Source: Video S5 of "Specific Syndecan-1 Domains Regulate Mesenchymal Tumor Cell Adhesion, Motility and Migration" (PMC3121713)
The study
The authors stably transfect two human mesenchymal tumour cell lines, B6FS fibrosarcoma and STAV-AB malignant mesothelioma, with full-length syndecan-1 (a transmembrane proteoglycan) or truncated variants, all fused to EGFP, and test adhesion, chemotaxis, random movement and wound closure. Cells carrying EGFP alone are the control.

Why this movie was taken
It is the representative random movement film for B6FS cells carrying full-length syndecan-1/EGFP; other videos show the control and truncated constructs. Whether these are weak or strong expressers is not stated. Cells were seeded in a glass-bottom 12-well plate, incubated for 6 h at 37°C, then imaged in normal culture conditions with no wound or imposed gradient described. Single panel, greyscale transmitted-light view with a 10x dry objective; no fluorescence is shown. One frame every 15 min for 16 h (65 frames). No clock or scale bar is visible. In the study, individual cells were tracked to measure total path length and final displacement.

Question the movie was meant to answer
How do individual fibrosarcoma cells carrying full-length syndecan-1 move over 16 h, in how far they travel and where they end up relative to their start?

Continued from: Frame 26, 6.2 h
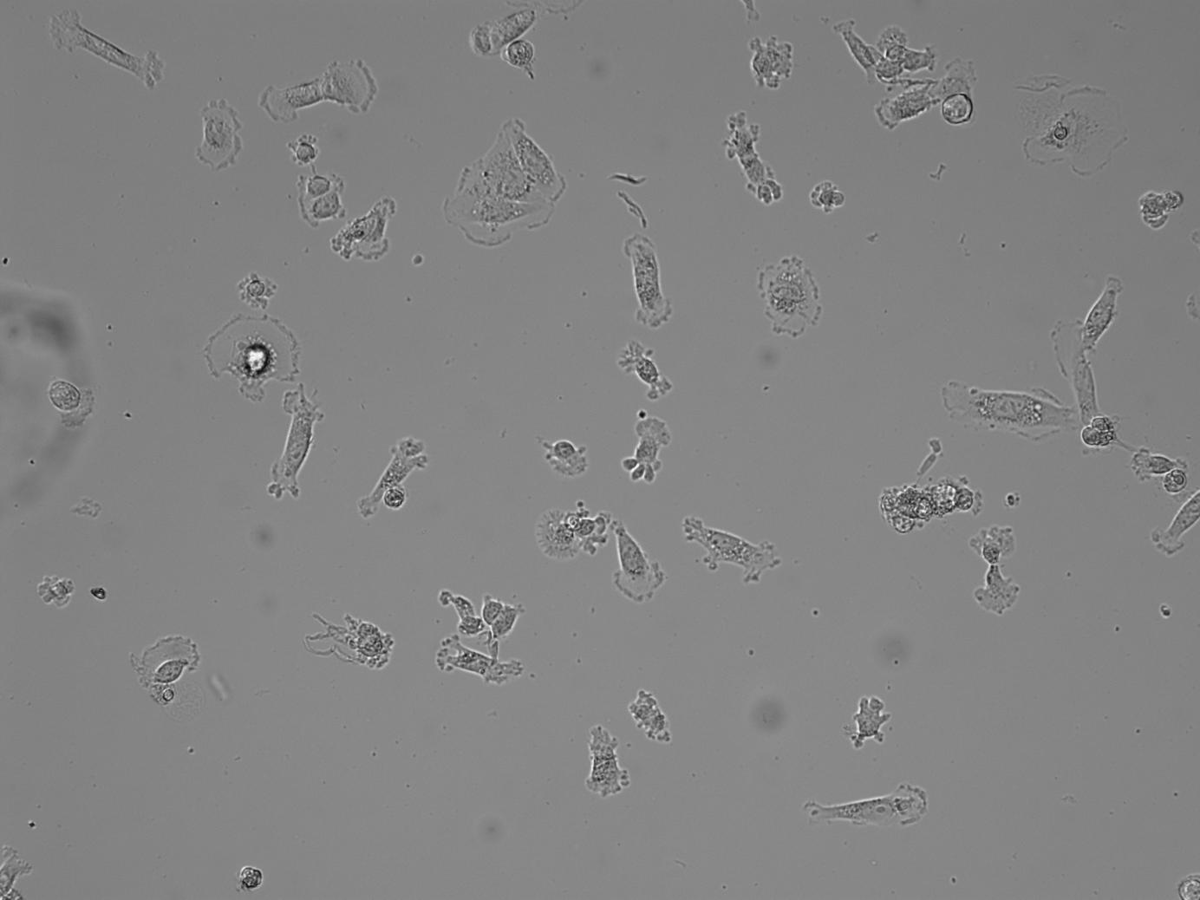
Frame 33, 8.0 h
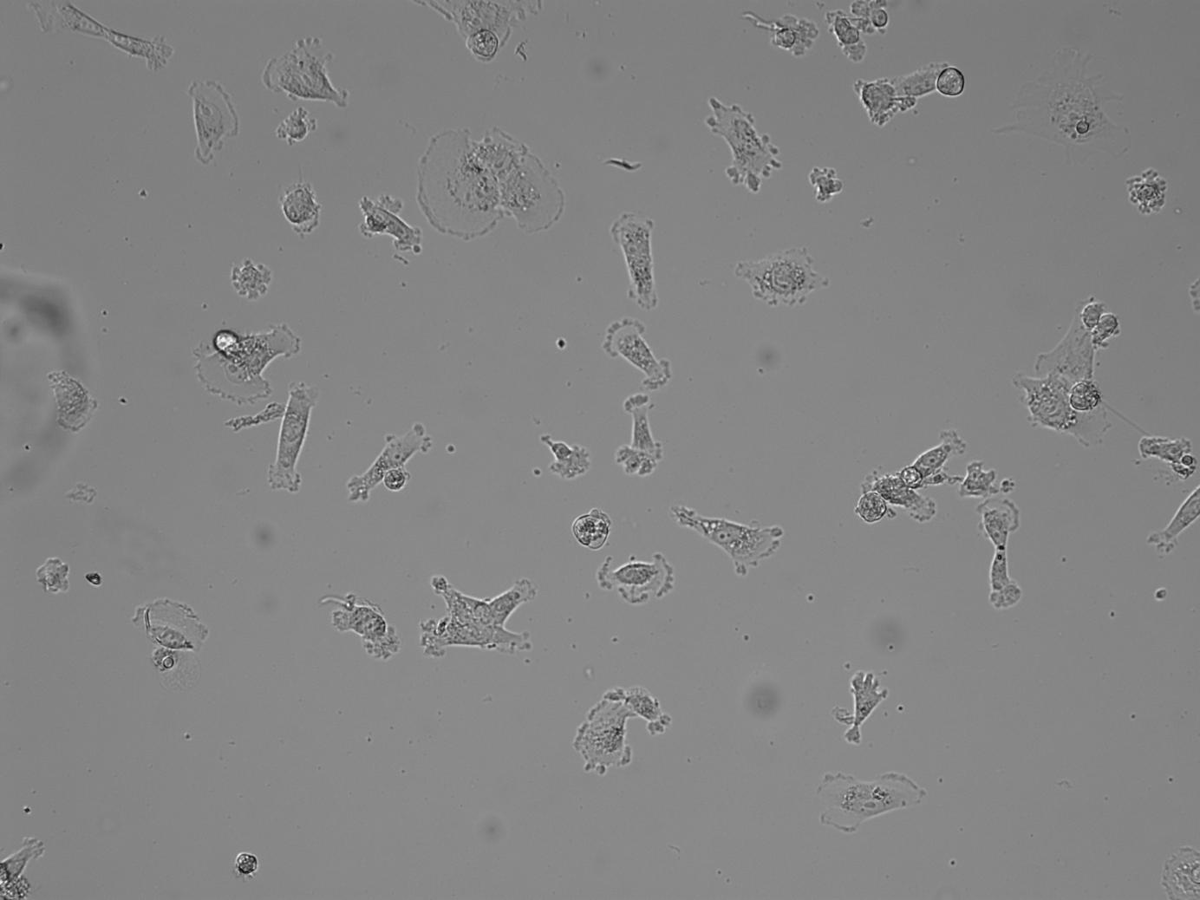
Mitosis and contact are now shaping more paths than free crawling. The spindle-shaped cell at the tip of the elongated neighbour retracts from 6.5 h, is a smooth sphere at 7.0–7.5 h, breaks into several lobes by 7.8 h and leaves two compact cells at 8.0 h, as expected for mitosis with blebbing daughters. Meanwhile the broad cell draws itself toward and over that neighbour, so the contact seems to be a point it pulls against, not just a passive anchor.

Contacts also loosen: the dense clump opens into spread, then elongated cells, and one appears to separate. Elsewhere, a small group flattens into a single star-shaped sheet by 7.5 h; tight adhesion or fusion could hide its borders. The lamellar cluster stays joined while spreading outward.

The isolated elongated cell broadens again almost in place, so its earlier polarisation did not lead to travel. The refractile body moves from its host's centre to its edge, making a cell riding on the surface more plausible than engulfment.

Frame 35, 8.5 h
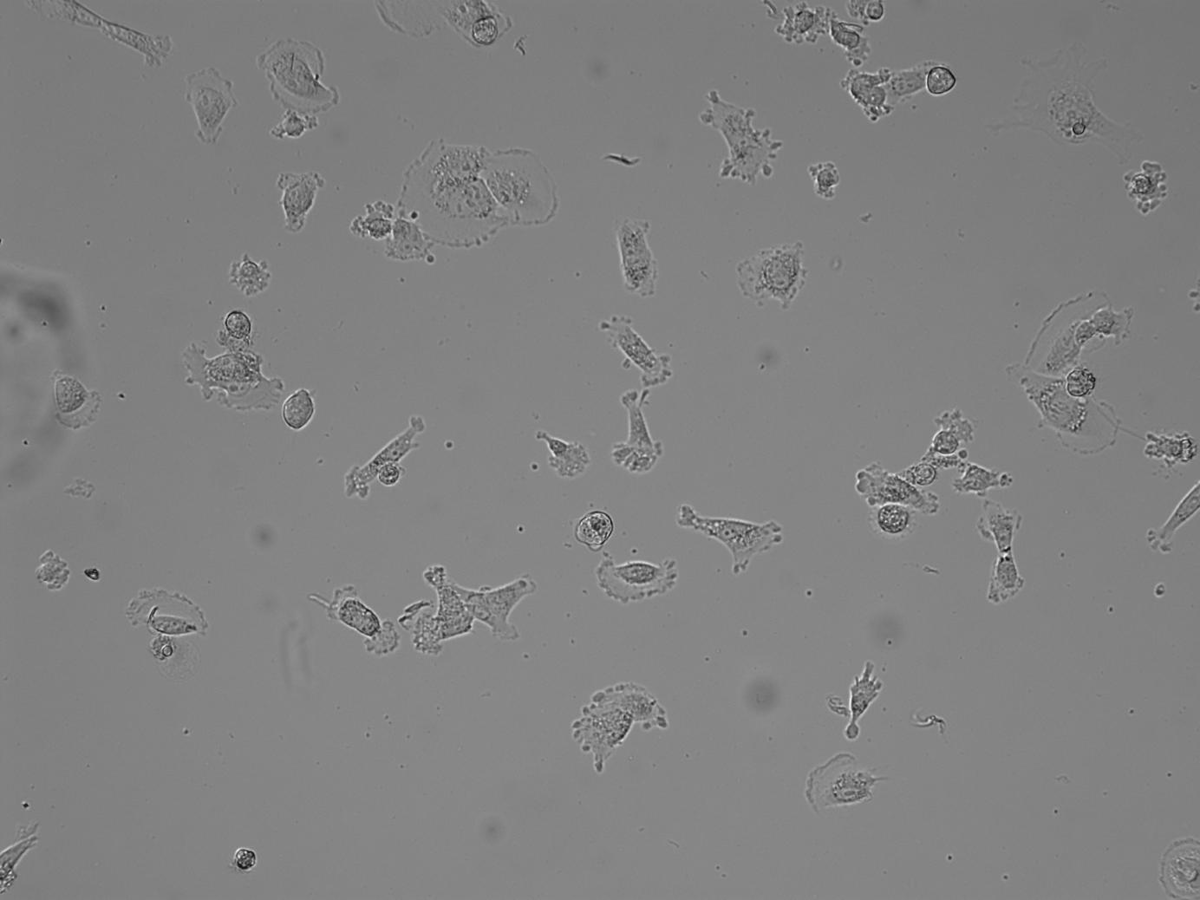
Contraction and rear release are reshaping fibrosarcoma cells faster than crawling moves them. The long cell beside the refractile body's host stays stretched through 8.2 h, then by 8.5 h is a smooth lemon shape near one end of its former length. It probably lost adhesion at the other end; mitotic entry is possible, and the recoil shifts its centre without frontal advance. An isolated broad cell also retracts one side to a point while its opposite lamella fans out and edges forward, giving a modest crawling step.

The refractile cell leaves its host intact by 8.2 h, ruling out lasting engulfment, and a small ragged foot then lies between them. The star-shaped sheet now shows an internal border, so adhesion fits better than fusion.

A short elongated body resolves into two cells, one touching the lamellar cluster; division or separation of neighbours could explain it. Elsewhere, two touching broad cells extend smooth lamellae in opposite directions, away from their contact, while two small round neighbours respread.

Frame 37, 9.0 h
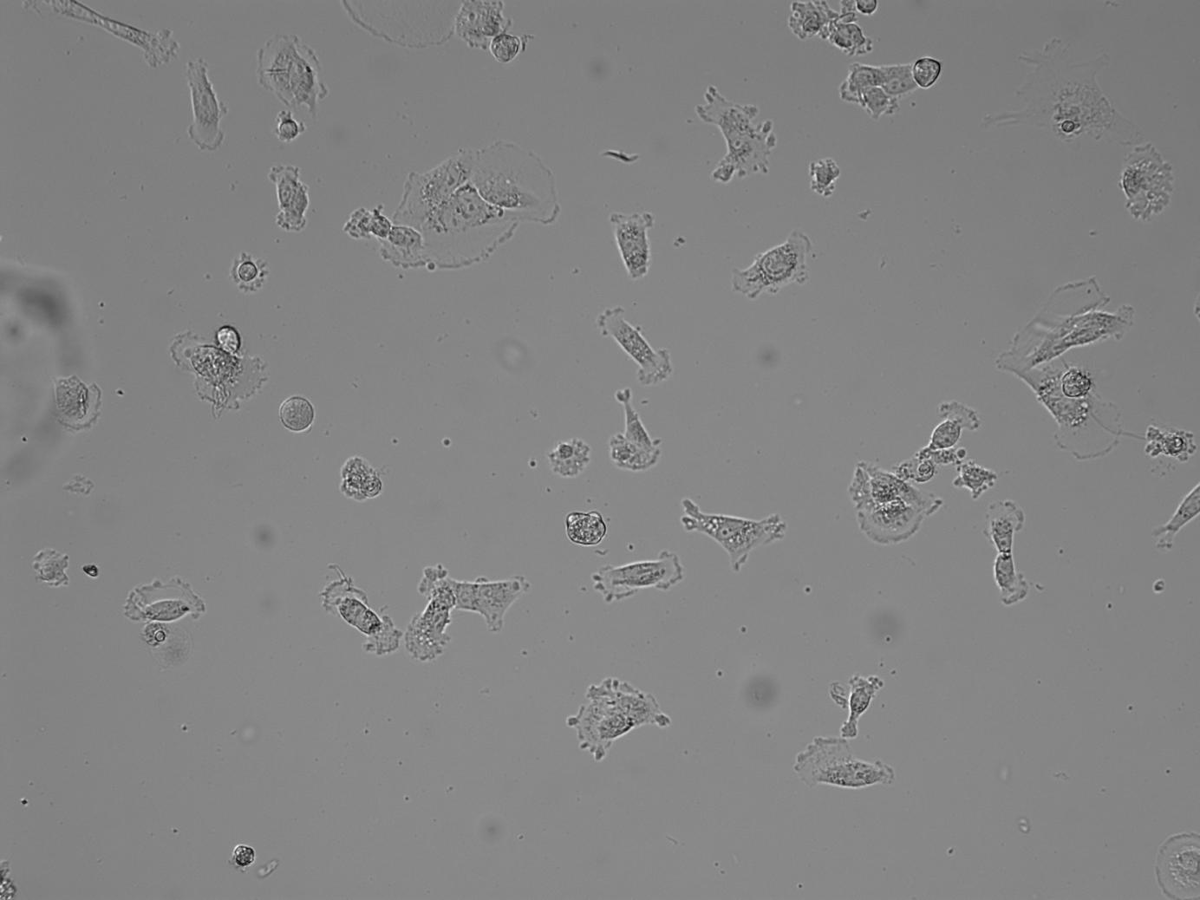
Cells are gaining and losing adhesion at similar speeds, so shape turns over quickly with little travel. The lemon-shaped cell is a smooth sphere by 8.8 h and still one at 9.0 h, which makes mitotic entry more likely than recoil alone, though it has not divided. A long cell carrying a small round neighbour tapers at one end, then collapses between 8.8 and 9.0 h into a ragged clump against that neighbour, which still shows as a round body at its edge; its rear adhesions probably gave way under contraction. A small tailed cell likewise loses its tail for a radial fringe.

Other cells spread: a round member of a cluster puts out a broad fan within 30 minutes while staying joined to its partner, and an isolated compact cell flattens on all sides. One radially fringed cell elongates, but barely moves off.

The refractile cell settles back against its host, whose lamella becomes ragged. A bright round cell blebs more, consistent with late mitosis or death.

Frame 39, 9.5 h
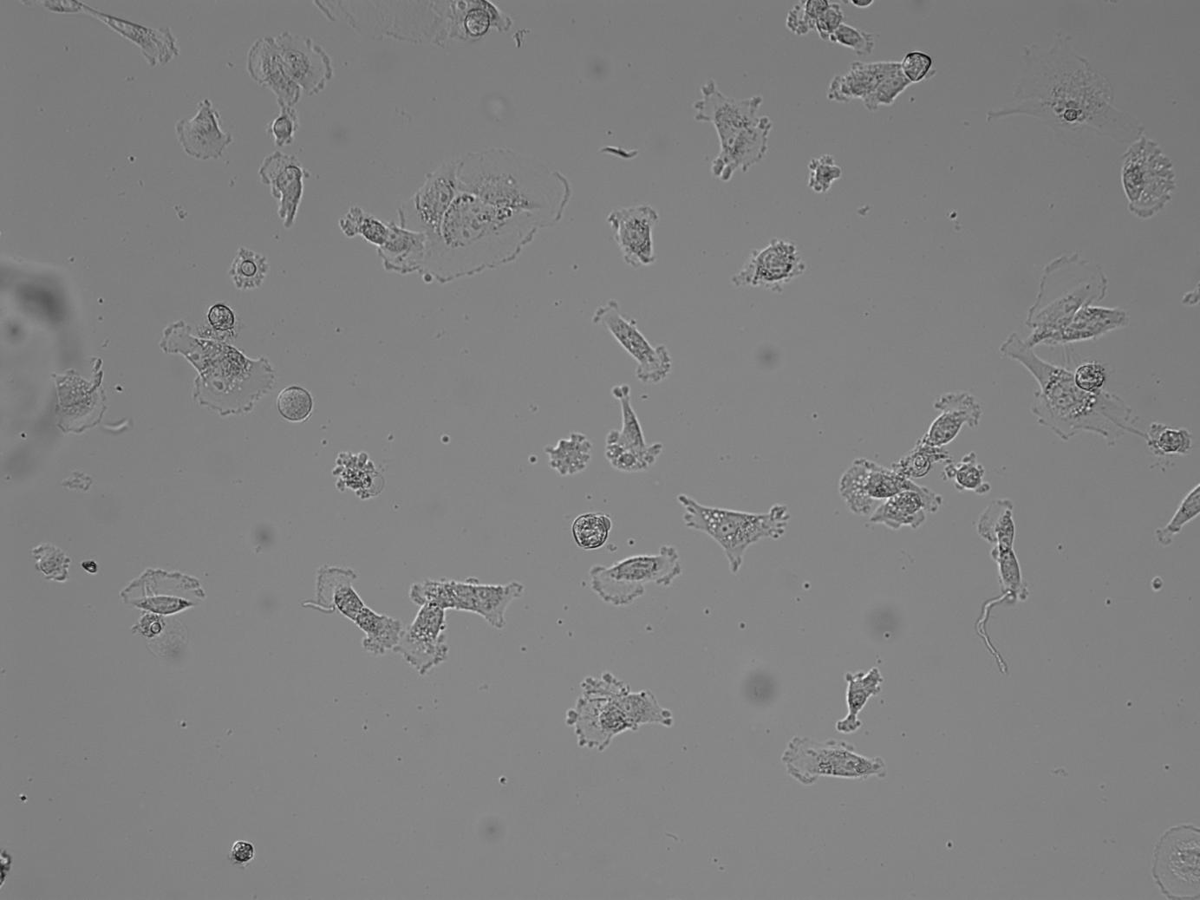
Contraction, rather than sustained crawling, still dominates these paths. One isolated elongated cell draws its long end in to a point by 9.2 h and then widens its other side by 9.5 h, moving its centre mostly by rear recoil. Another narrows to two pointed ends, then compacts in place with a ragged fringe, so its polarity lasts under half an hour.

Contacts keep loosening. The two lamellar cells near the refractile passenger separate, probably as contraction overcomes adhesion: the lower one loses its broad lamella and a gap opens. The refractile cell's other-side counterpart again stands off its host on a ragged foot, while that host smooths and broadens.

The smooth sphere remains undivided, now for about 45 minutes. The bright blebbing cell smooths, then lobes again without yielding daughters, which weakens late mitosis. Beside the collapsed ragged clump, the small round neighbour stands out dense at 9.2 h, then pales within 15 minutes to an empty-looking outline, as if it has lost its contents; membrane rupture and death fit best. The clump itself blebs over most of its surface.

A long wavy strand suddenly hangs from a touching pair that has hardly moved, so a captured fibre is likelier than a retraction tail.

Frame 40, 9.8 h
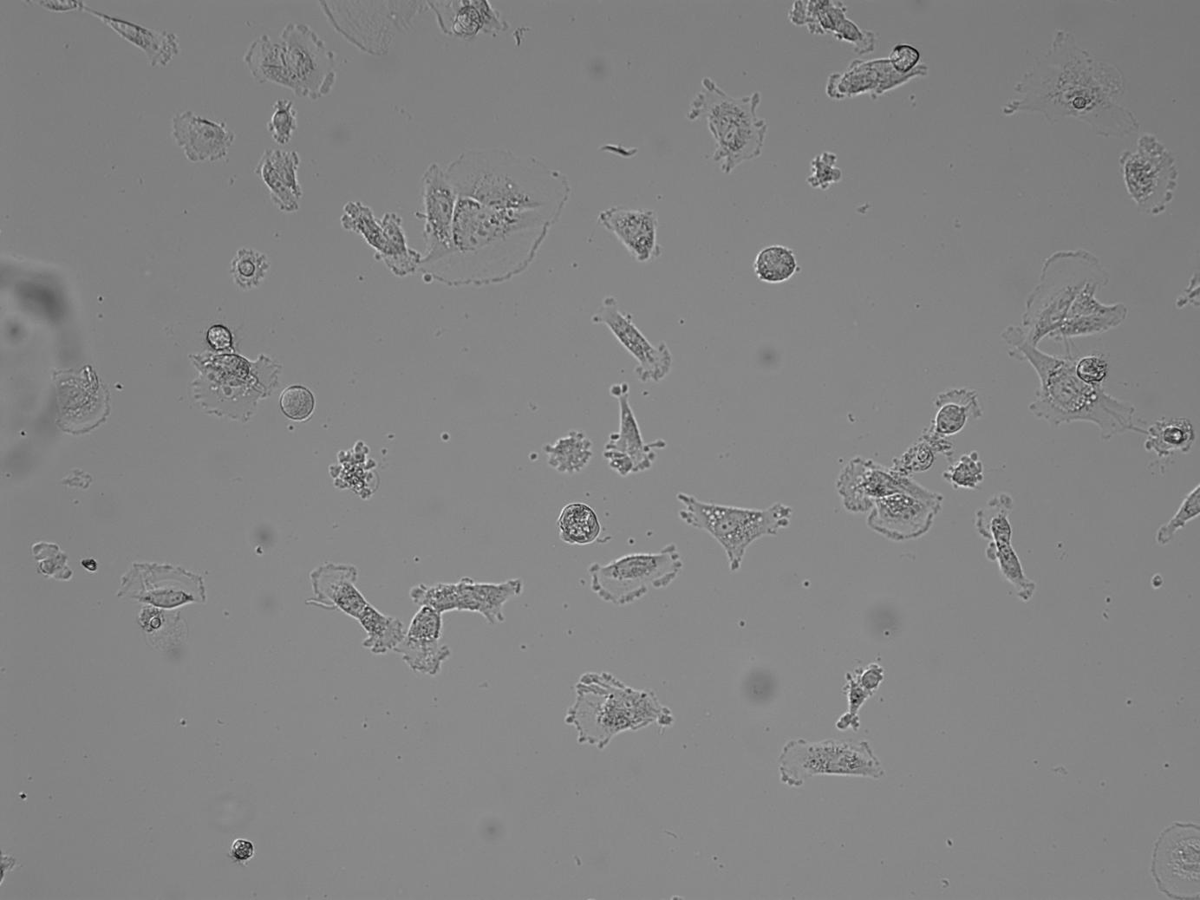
Adhesions are failing faster than fronts advance, so cells again move mainly by contraction. The spread host of the refractile cell withdraws its long arm while its opposite edge barely gains ground, which shifts its centre by recoil. The refractile cell drops back against it as its ragged foot disappears.

Contacts also give way. In a chain of neighbours, the flattened pair loses the process that joined it to a small cell, and a gap opens, while the next cell shortens its tail. Beside the large lamellar cluster, an attached cell narrows until it seems to touch only at a point.

One ragged, spread cell becomes a smooth sphere within 15 minutes, with little displacement, suggesting mitotic entry, although detachment is possible. The older sphere is still undivided after about an hour, so arrest or simple rounding becomes more plausible. The ragged clump's lobes grow more distinct, favouring death.

The wavy strand vanishes while its pair stays put, consistent with a loosely caught fibre.

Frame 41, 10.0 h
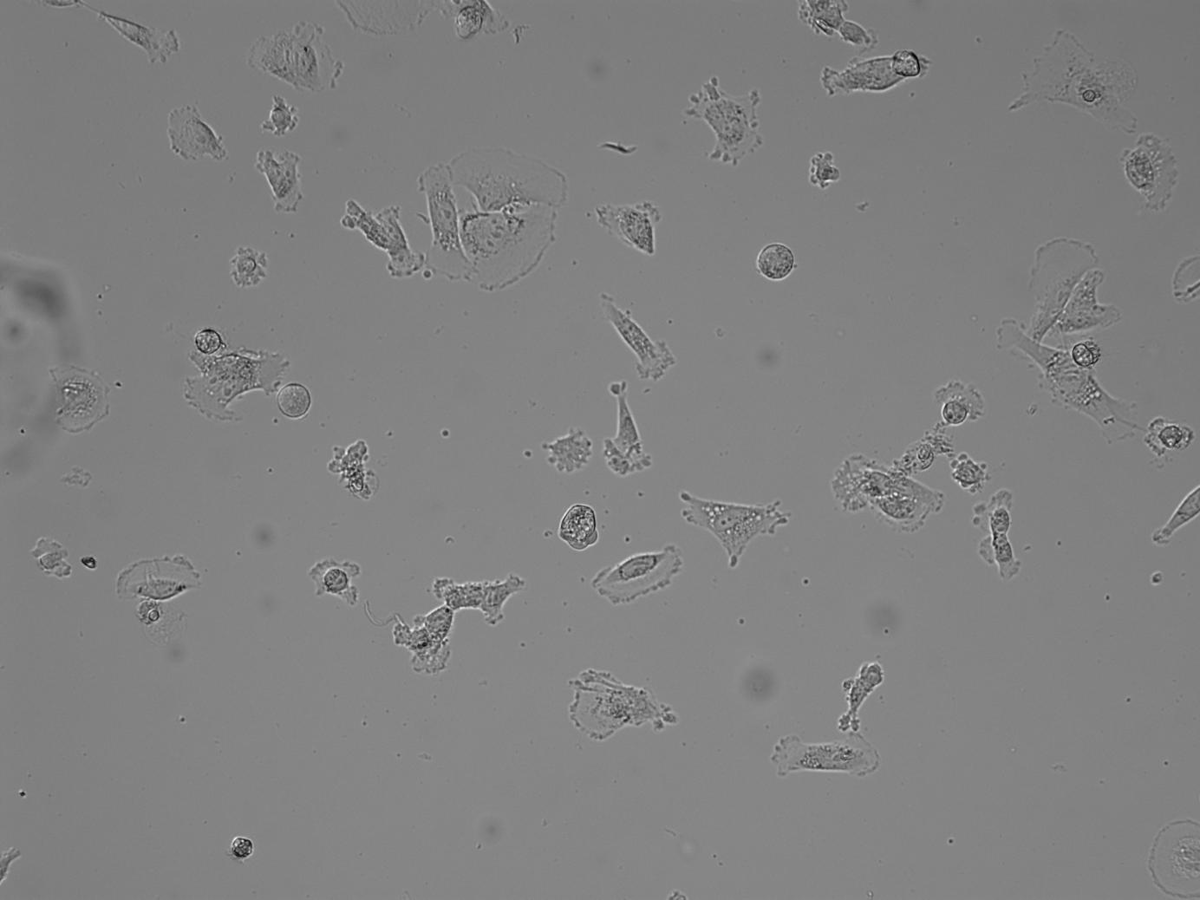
A stretched fibrosarcoma body pulls apart, and its two ends round up separately. The fan-tipped cell had thinned at mid-length by 9.8 h, with a dark body on each side of the narrowing; now one body is a small rounded cell on a ragged fringe, close to where it was, while the other is bunched against the partner linked to the group. Contractile tension probably broke the thin middle rather than the contact, which holds. The fan-tipped cell may have been two tightly joined cells, or one two-nucleate cell torn apart. A wavy strand lies between the two halves, perhaps a retraction fibre, but a short strand already lay beside the fan-tipped cell, so a captured fibre remains possible.

The refractile cell's host turns more polar almost in place: its lower edge becomes concave, and an arm reaches the smooth sphere. That sphere is still undivided after about 75 minutes, which favours delayed mitosis or simple rounding over a normal quick division.

In the lamellar cluster, the narrow member broadens downward as its larger neighbour withdraws from that corner, so they trade territory while staying joined. The lobed clump narrows without respreading, still favouring death.

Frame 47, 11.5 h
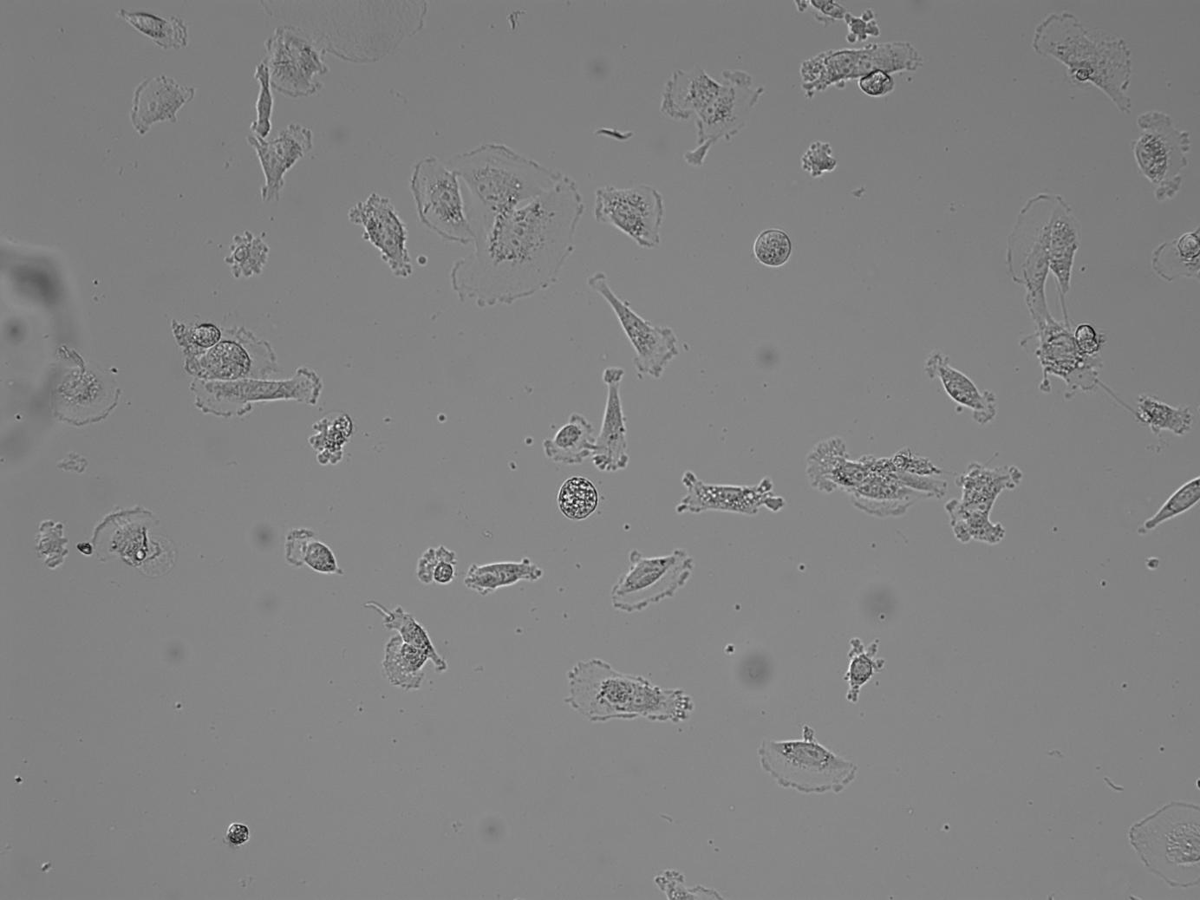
The long-lived sphere beside the refractile cell's host was mitotic after all, correcting my suggestion of simple rounding. It pinches into a dumbbell at 10.2 h and gives two spheres by 10.5 h. Mitosis was slow, about 1.5 h rounded, but adhesion returns fast: by 10.8 h the daughters have flattened along the host and soon share one elongated outline. As at 3.5 h, cytokinesis may have failed late, or one daughter may lie over the other or under the host.

The bright blebbing cell also becomes two-lobed at 10.5 h, but is one granular sphere from 10.8 h, so failed cytokinesis or death fits better than division. The lobed clump keeps blebbing without respreading, again favouring death.

Contraction drives the fastest moves. The long cell beneath the paired lamellar cells withdraws the arm it had pushed toward its lower neighbour between 10.2 and 10.5 h, laying bare the thin strand that has joined those neighbours for hours. The group's flattened pair parts from its lower neighbours, then separates into a small ragged cell and a spindle.

Slow crawling continues too: an isolated cell with a small round body at its rear advances more than one cell diameter behind a broad lamella.

